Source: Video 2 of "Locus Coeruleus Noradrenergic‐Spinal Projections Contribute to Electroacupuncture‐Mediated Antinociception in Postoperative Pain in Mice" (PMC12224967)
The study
The authors cut the plantar skin and muscle of one hindpaw as a model of postoperative pain, apply EA at the ST36 acupoint, and test what noradrenergic neurons of the locus coeruleus and their spinal projections do in it.

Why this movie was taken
It belongs to a set monitoring noradrenaline in the spinal dorsal horn of incision-injured DBH-Cre mice during different interventions. This one is most probably EA (2/100 Hz, 2 mA, 5 min); the caption does not say, and the text cites Videos 1 and 2 together for EA and sham EA (needle, no current). A virus injected in the L3-L4 dorsal horn expresses the fluorescent sensor NE2h (brighter when noradrenaline rises), imaged by miniscope through a GRIN lens. Screen recording of analysis software: left, panel labelled 'Trimmed'; right, panel labelled DFF (apparently relative fluorescence change), with three orange manual regions; bottom, their traces C0-C2 against time, fully drawn from the start. The clock runs to 360 s. Intervention onset is not marked; no scale bar.

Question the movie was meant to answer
Does the noradrenaline signal in the dorsal horn change during the intervention, and if so how and when?

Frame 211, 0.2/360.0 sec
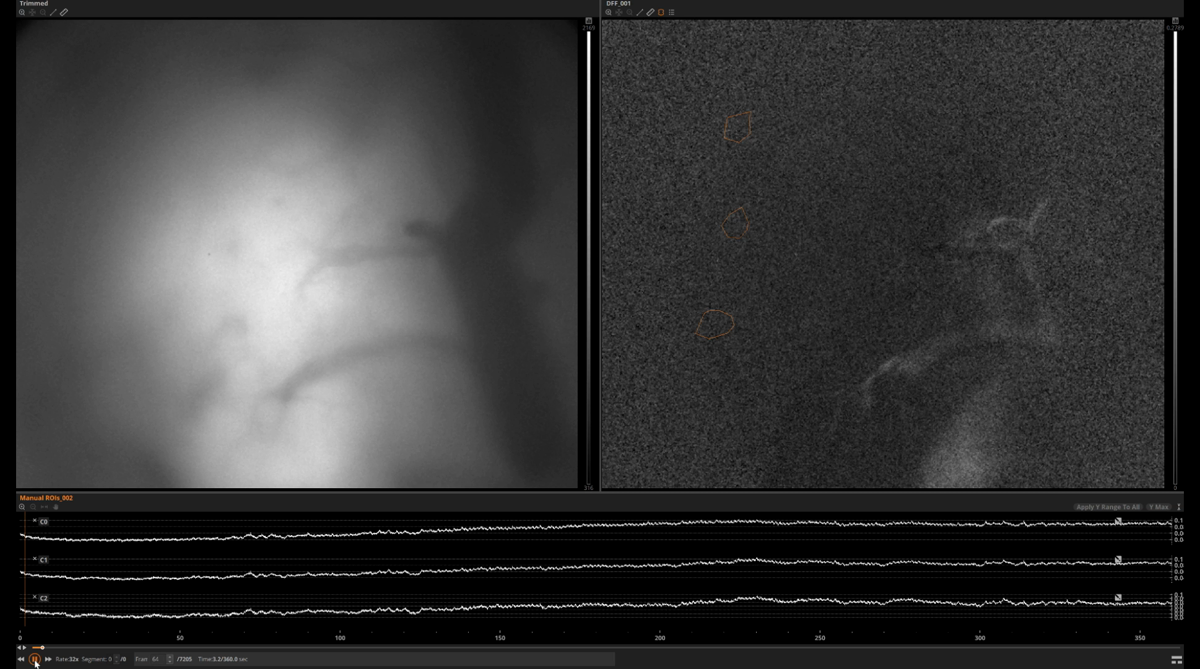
The lumbar (L3-L4) dorsal horn, where hindpaw nociceptors hand their input to spinal neurons, is filmed here under descending noradrenergic control. Locus coeruleus axons reach this region and release noradrenaline, largely by diffuse volume transmission. In other work, it acts on α2 receptors to reduce transmitter release from nociceptor terminals and to hyperpolarize dorsal horn neurons. Here NE2h, a membrane sensor built on an adrenergic receptor and driven by the neuronal hSyn promoter, reports the extracellular transmitter rather than spikes. The movie's title names the intervention as EA at ST36, so the experiment asks whether EA recruits this pathway after incision.

At the start, noradrenaline appears low: the DFF signal is weak and almost featureless across the sensor-expressing tissue, including all three regions. The broad glow in the raw image reflects sensor expression and illumination as well as noradrenaline, and no single cells resolve. Blood absorbs light, so a wide vessel, possibly a surface vein, and its branches appear dark. DFF seems to use each point's lowest level in the recording as its reference, so the signal along the branches and in a patch beside the large vessel marks places now above their own minimum. Slight tissue movement or changing blood volume explains that more easily than local release. The pre-drawn traces dip slightly from here, then climb slowly and together, a rise the coming frames must test.

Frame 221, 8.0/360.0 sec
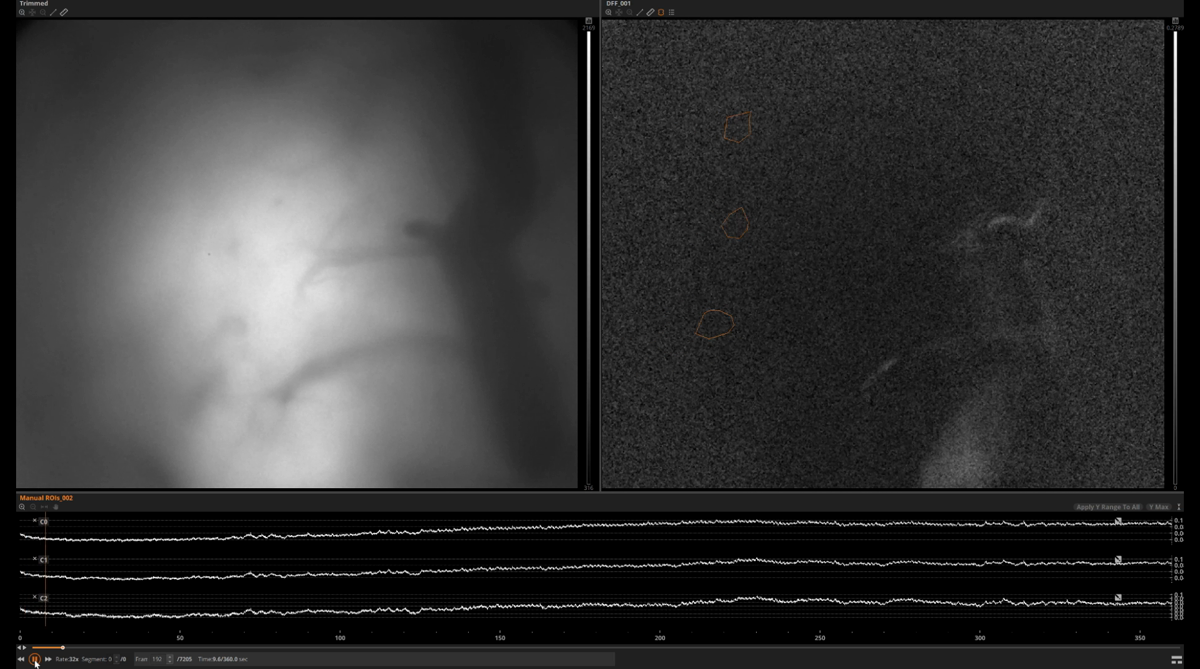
Dorsal horn noradrenaline shows no rise yet. Instead, the NE2h signal slips slightly: the DFF background darkens across the sensor-expressing tissue, and all three regional traces decline together. GRAB-type noradrenaline sensors generally respond within about a second, so a strong release in these regions should already be visible. Falling tonic release could produce the dip, perhaps as arousal from handling wears off, but so could early photobleaching under the excitation light. A shared decline cannot separate the two.

The tissue along the vessels behaves differently. The signal at the branch edges thins unevenly from moment to moment, the broad band on the lower branch shrinking to a short streak and the loop near the upper branch to an arc. This close tracking of vessel walls strengthens the earlier reading of small movements or changes in vessel calibre. The patch beside the large vessel persists, suggesting a standing offset from the reference rather than a release burst.

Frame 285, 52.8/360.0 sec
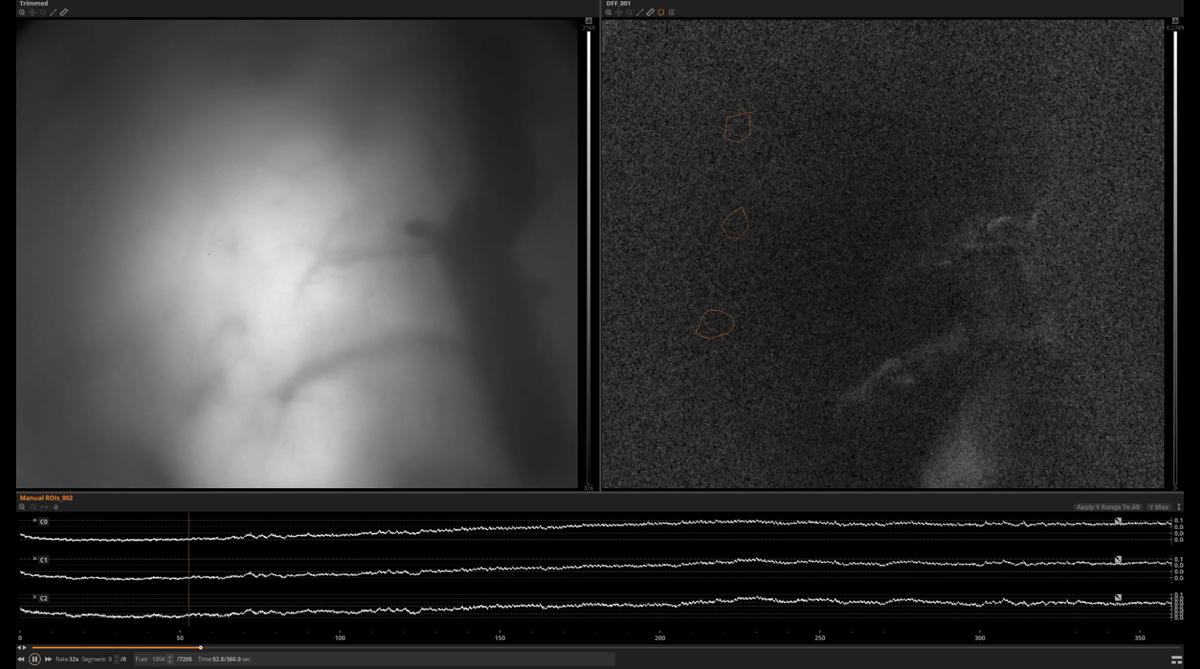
Dorsal horn noradrenaline settles at a low, steady level. After the early dip, the three regional NE2h traces flatten by roughly 20 s and run together along a shallow trough, with at most the first hint of an upturn near 50 s. The sensor-expressing tissue stays dim in DFF, without a local release burst. Probably tonic release balances reuptake and diffusion here, though a fast bleaching phase that has run out would look similar. A 5 min EA session would leave 60 s of this recording unstimulated, so this may be baseline, but that is a guess.

The tissue shifts briefly in the low twenties of seconds: almost the whole lower vessel branch lights up with a dark band alongside, then fades to patches. Such paired edges fit displacement better than release, perhaps from a breath or a twitch. The regional traces show no clear matching jump, so this movement hardly reaches them.

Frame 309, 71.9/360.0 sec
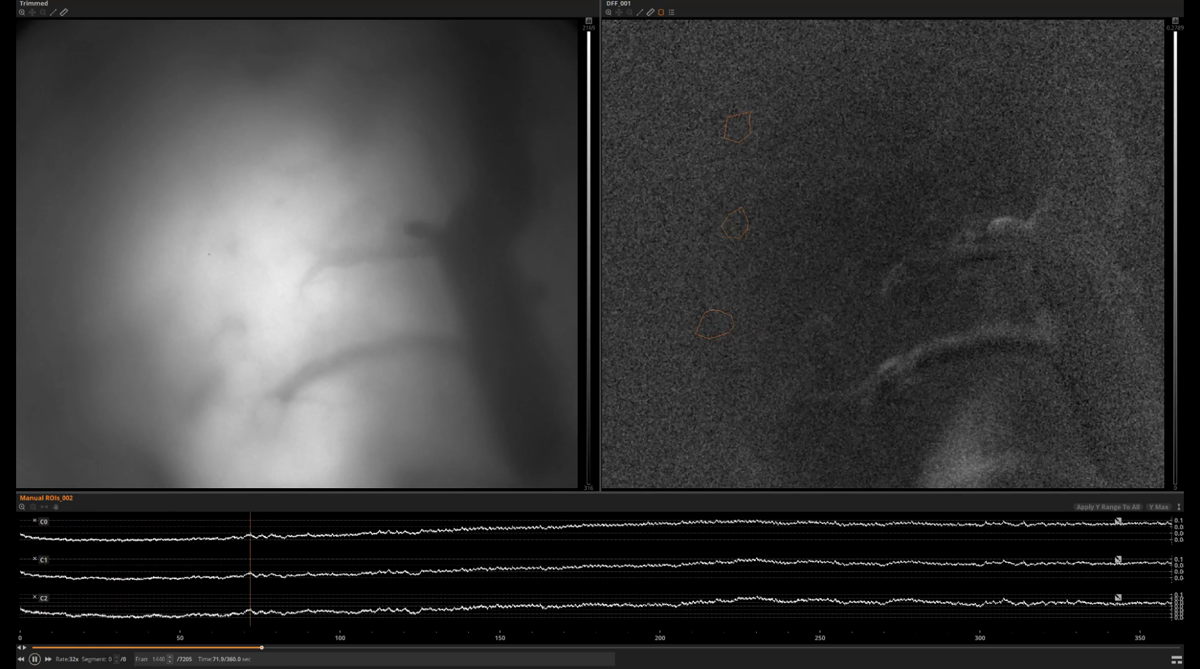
Dorsal horn noradrenaline may be starting to rise. After the trough, all three regional NE2h traces turn gently upward from about 60 s, and the DFF background around the regions brightens slightly. By 70 s they have recovered roughly half of the early dip; only a brief bump at about 71 s touches the starting level. Bleaching can only lower the signal, so it cannot explain this turn. More locus coeruleus firing, with transmitter spreading diffusely, would lift all three regions together like this. A slow change in blood volume or focus could do the same, and the change is still small.

The bump, shared by all three traces, is poor evidence for a release burst: the tissue shifts again then, lighting both vessel branches along one edge with a dark band beside the lower one. Unlike the earlier shift, this one may reach the regions. If EA began at 60 s, the stimulated limb's twitching could be moving the cord, but onset remains a guess.

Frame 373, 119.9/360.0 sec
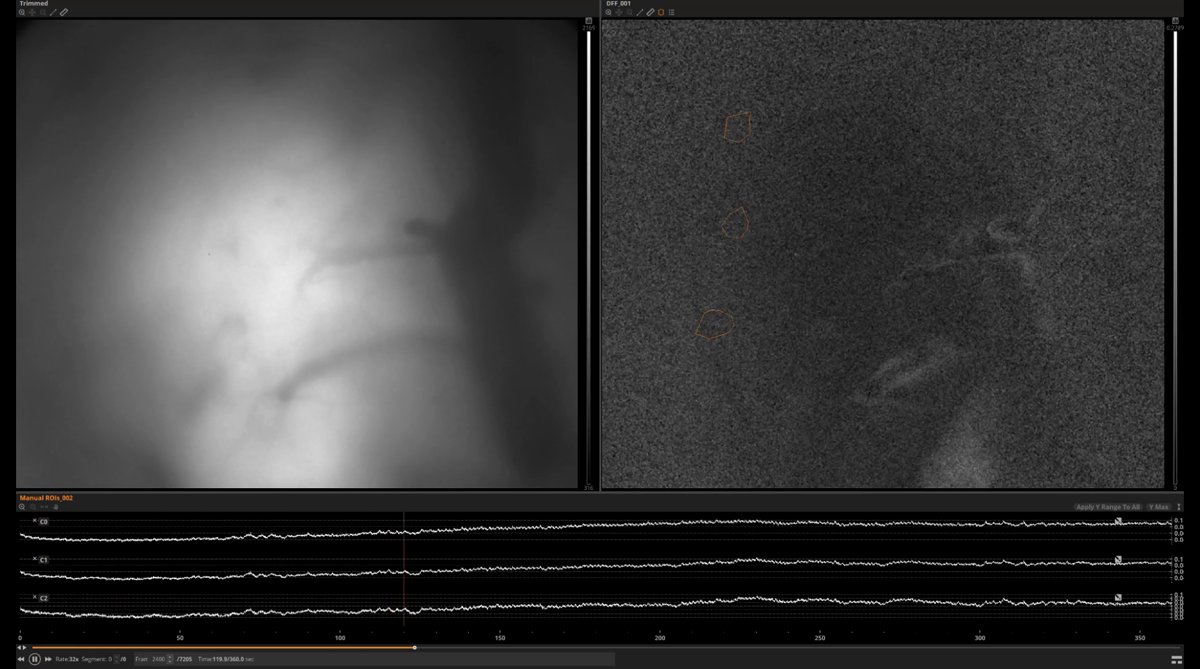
Dorsal horn noradrenaline probably keeps rising, but slowly and in small steps. All three regional NE2h traces hover just below their starting level until about 100 s, gain a little together between about 105 and 115 s, and mostly hold that gain to 120 s. The top region now exceeds its starting level; the lower two have only just regained theirs. That pace suggests a gradual shift in tonic release, with transmitter building up as release slightly outpaces reuptake, rather than a burst locked to a stimulus.

The rise reaches most of the sensor-expressing tissue, though not equally. The flank away from the large vessel, which holds the regions, is roughly 2.5% above the trough, and the brightest core about 2%. The core looks much darker in DFF partly because noisy, dim tissue sits higher above its own minimum, so that contrast does not mean the core is unresponsive.

By about 113 s, both sides of the lower vessel branch light up as a narrow loop. The branch has shifted by a few percent of its width. Against a lowest-level reference a displaced edge mostly shows as brightening, so slight movement fits as well as narrowing.

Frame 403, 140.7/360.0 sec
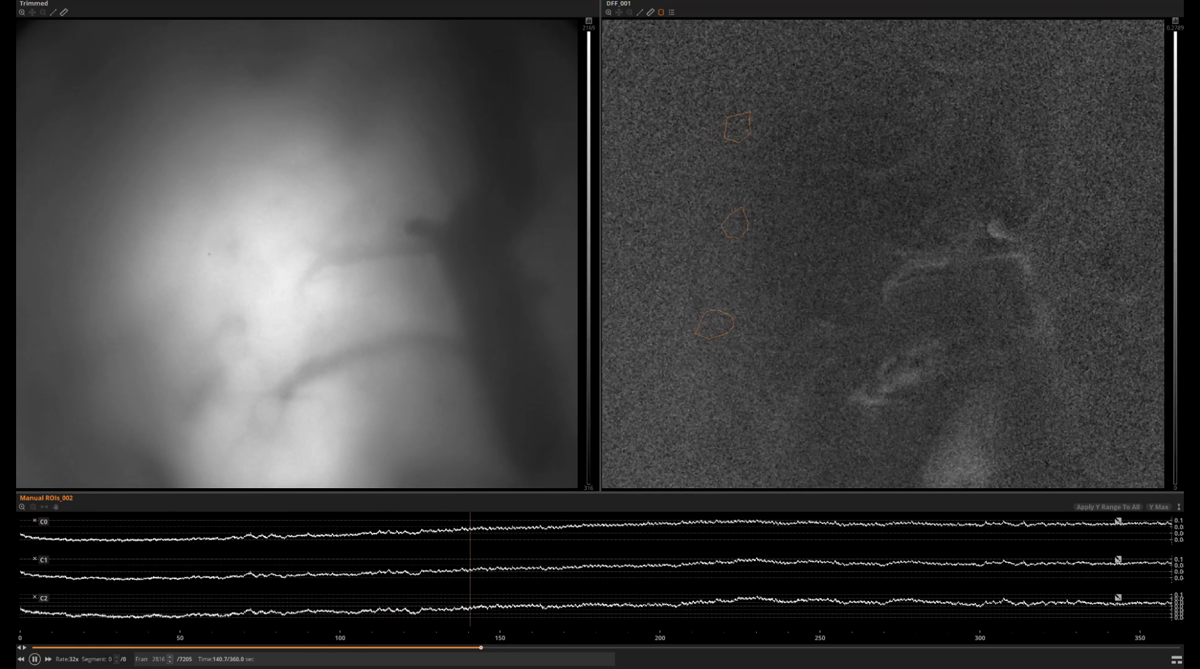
Dorsal horn noradrenaline probably continues its gradual build-up. All three regional NE2h traces sink slightly from 120 s to a low near 124 s, recover by 125-126 s, then climb steadily together to 140 s. The vessels jump aside and return within the same few seconds, so movement explains the dip better than a change in release. The sustained climb fits tonic locus coeruleus output rising slightly faster than reuptake and diffusion clear the transmitter.

The rise also spreads. By 140 s the flank holding the regions is about 4% above the trough and the sensor-rich core about 3%, although the core still looks darkest in DFF. This fits transmitter accumulating across the tissue.

A fine ripple, a little slower than one beat per second, becomes regular on all three traces after about 125 s. It is probably breathing or another rhythmic movement, since it rides on the climb without changing it.

Caution is still needed, because the upper vessel branch and the adjoining wall of the large vessel now keep a nearly continuous bright outline. The tissue has settled slightly out of its earlier position. A sideways shift this small accounts for only a minor part of the rise, but focus or blood volume could add more, and without a marked onset the climb cannot be tied to EA.

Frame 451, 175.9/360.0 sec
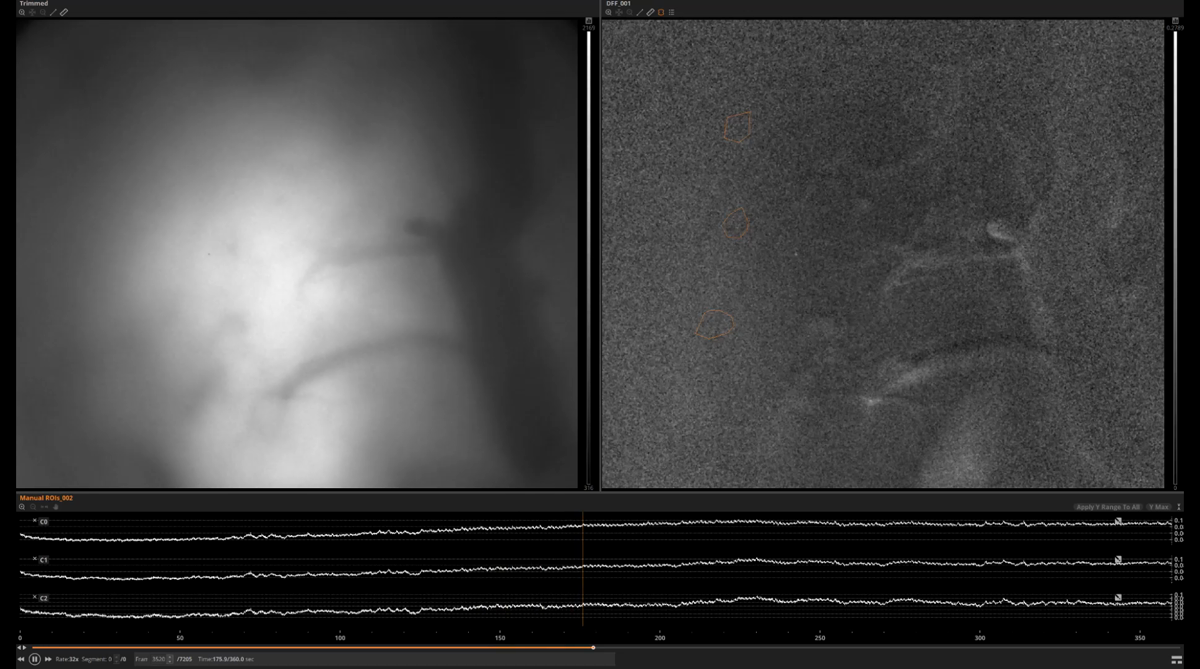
Dorsal horn noradrenaline probably keeps building, but more slowly. The three regional NE2h traces gain only a little together between 141 and 176 s, with no burst. Clearance by reuptake and diffusion may be catching up with a modestly raised tonic release, though bleaching could also blunt the climb.

The flank holding the regions is brighter in DFF by 176 s, at 4-5% above the trough, and the sensor-rich core has followed to nearly 4%. The regions lie at the dim margin of the sensor glow, where a small gain in scattered or out-of-focus light makes a larger fractional change, so this modest difference need not mean more release at the margin.

Vessels keep shifting too. The lower branch's loop becomes one bright band with a dark edge, as expected when a displaced vessel darkens tissue that has itself brightened. A faint round patch strengthens between the lowest region and this branch, but it overlies a dark notch in the raw image, so shifting blood absorption is likelier than a responding cell.

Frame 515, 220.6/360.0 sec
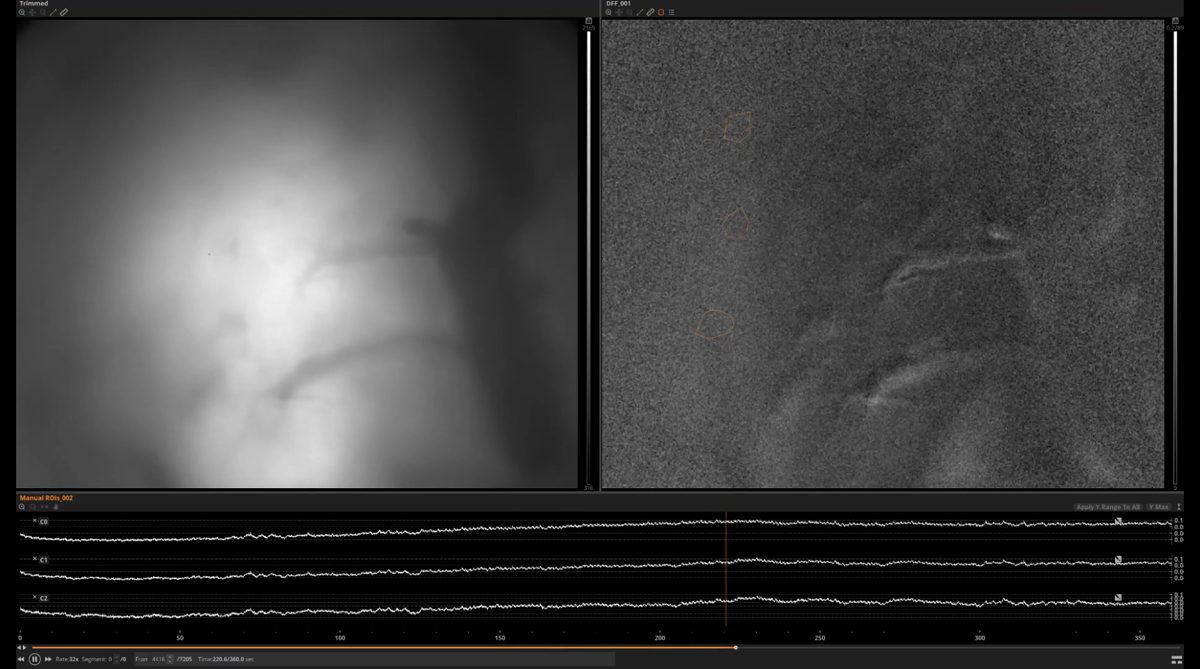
Dorsal horn noradrenaline probably approaches a plateau. The three regional NE2h traces gain little from 176 to about 205 s, then edge up to near their highest level by 220 s. Such flattening would be expected if reuptake and diffusion now nearly match a raised tonic release, although bleaching could produce it too.

The late gain is less uniform than before. The lowest region dips and steps up near 205 s, the middle one follows more gently, and the top one barely changes. The vessel branches, the patch beside the large vessel and that vessel's wall all sharpen around the same moment, so tissue movement probably contributes to the step.

By 220 s the large vessel's outline has faded and its patch has shrunk, yet the traces stay high. This is not a return to the starting position: the tissue has begun to slide sideways, away from the large vessel and toward the flank holding the regions. Broad streaks brighten below the lowest region, around the dark notch, as it does so. Displacement therefore still belongs among the possible contributors to the rise.

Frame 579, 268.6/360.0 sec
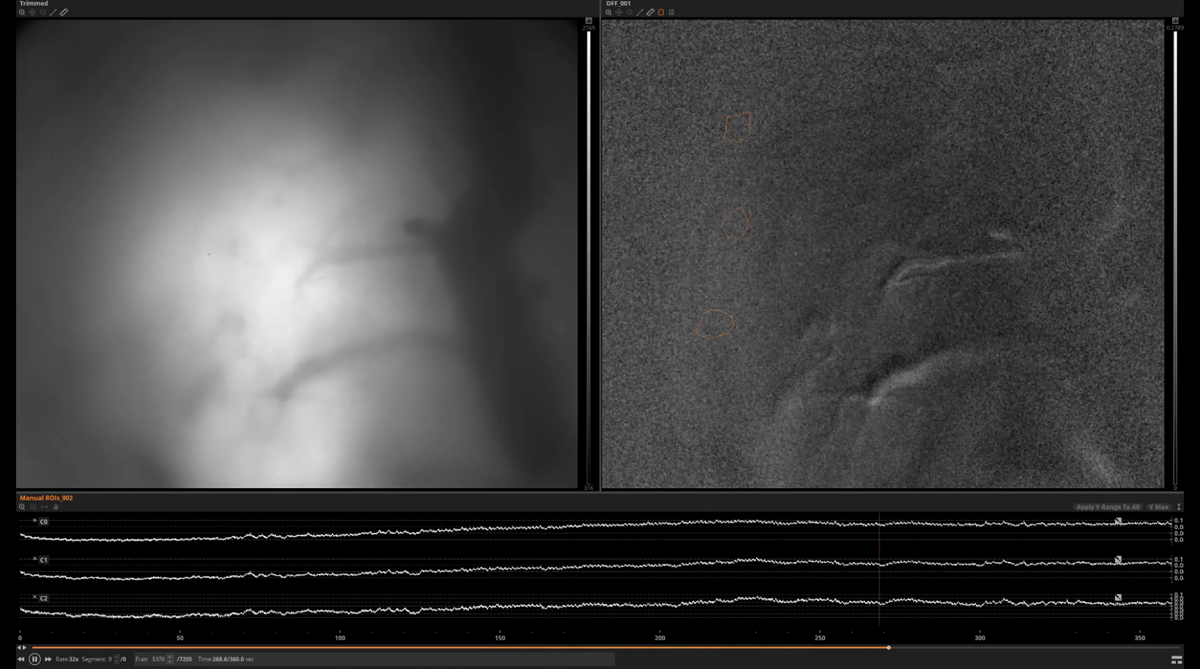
Dorsal horn noradrenaline probably settles onto a plateau. The three regional NE2h traces crest between about 224 and 230 s, sag slightly by about 240 s, partly recover around 245-252 s and ease again by about 257 s, staying well above the early trough. A tonic release that has stopped growing, now matched by reuptake and diffusion, would give this shape. In other work, α2 autoreceptors on noradrenergic neurons and their terminals restrain release, so such feedback could contribute. Bleaching could also hold the signal down.

The crest itself is poor evidence for a release peak. It is clearest in the lower two regions, and it coincides with the tissue completing its sideways slide by about 230 s, which brings brighter tissue under those regions. That slide is large enough to account for the last part of their climb.

The sensor-rich patch in the angle between the lower branch and the large vessel goes the other way: after brightening with the rest, it dims below its trough level by 268 s. A patch beside a vein could darken through a shifting or widening vessel or a change of focus, so this is weak evidence for a local fall in noradrenaline. The tissue around the dark notch folds into shifting bright and dark edges meanwhile.

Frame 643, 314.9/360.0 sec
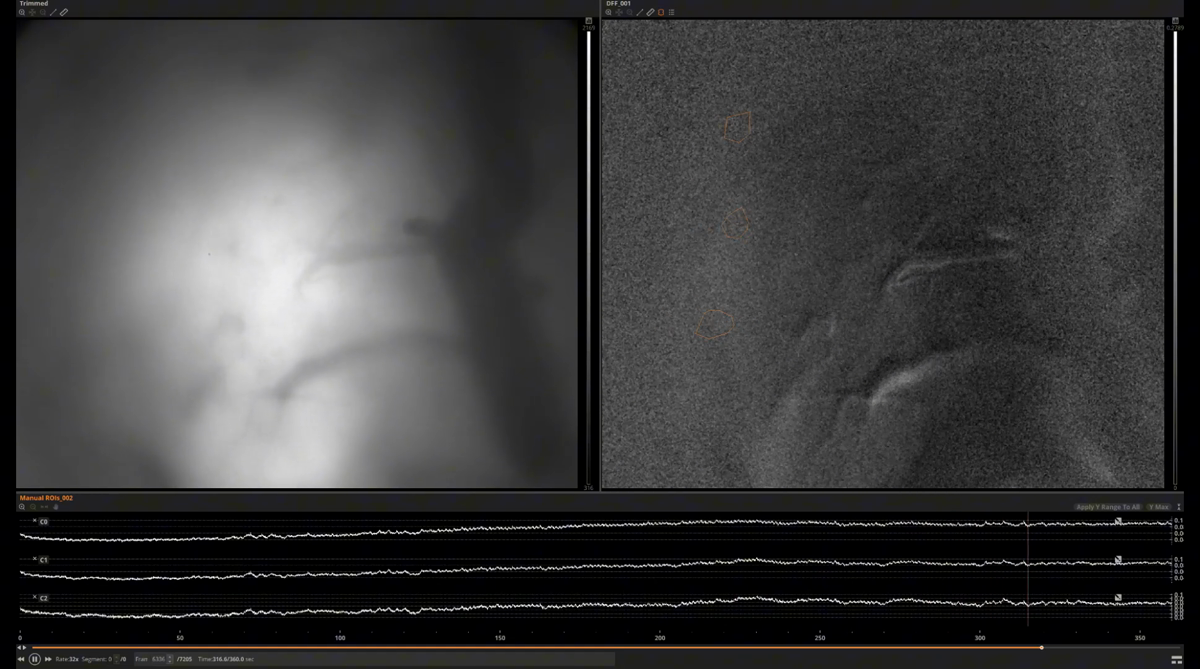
Dorsal horn noradrenaline probably holds its raised plateau. From 269 to 315 s all three regional NE2h traces stay well above the early trough, with a low swell near 275-280 s, a sag to about 300 s that is deepest in the lowest region, and a small step and ripple just after. In the parabrachial nucleus of anaesthetized mice, NE2h transients decay with time constants of about 15-20 s and can outlast a stimulus by over a minute (PMC10162360). A level held this long still suggests continuing tonic release, but slow clearance could carry part of it. A lasting change in focus or blood volume could hold the same level with no release at all.

No off-response appears. Had a 5 min intervention started with the recording, it would have ended at 300 s, and 15 s may be too short to see the decay; the onset guessed earlier, near 60 s, would leave it still running.

The tissue keeps shifting back and forth around its displaced position, and the vessel edges and the folds around the dark notch strengthen and weaken with it. The lasting displacement could supply up to about a third of the rise in the upper two regions but hardly any in the lowest, so movement explains the small waves better than the whole plateau. The patch beside the large vessel keeps dimming, now about 5% below its trough level.

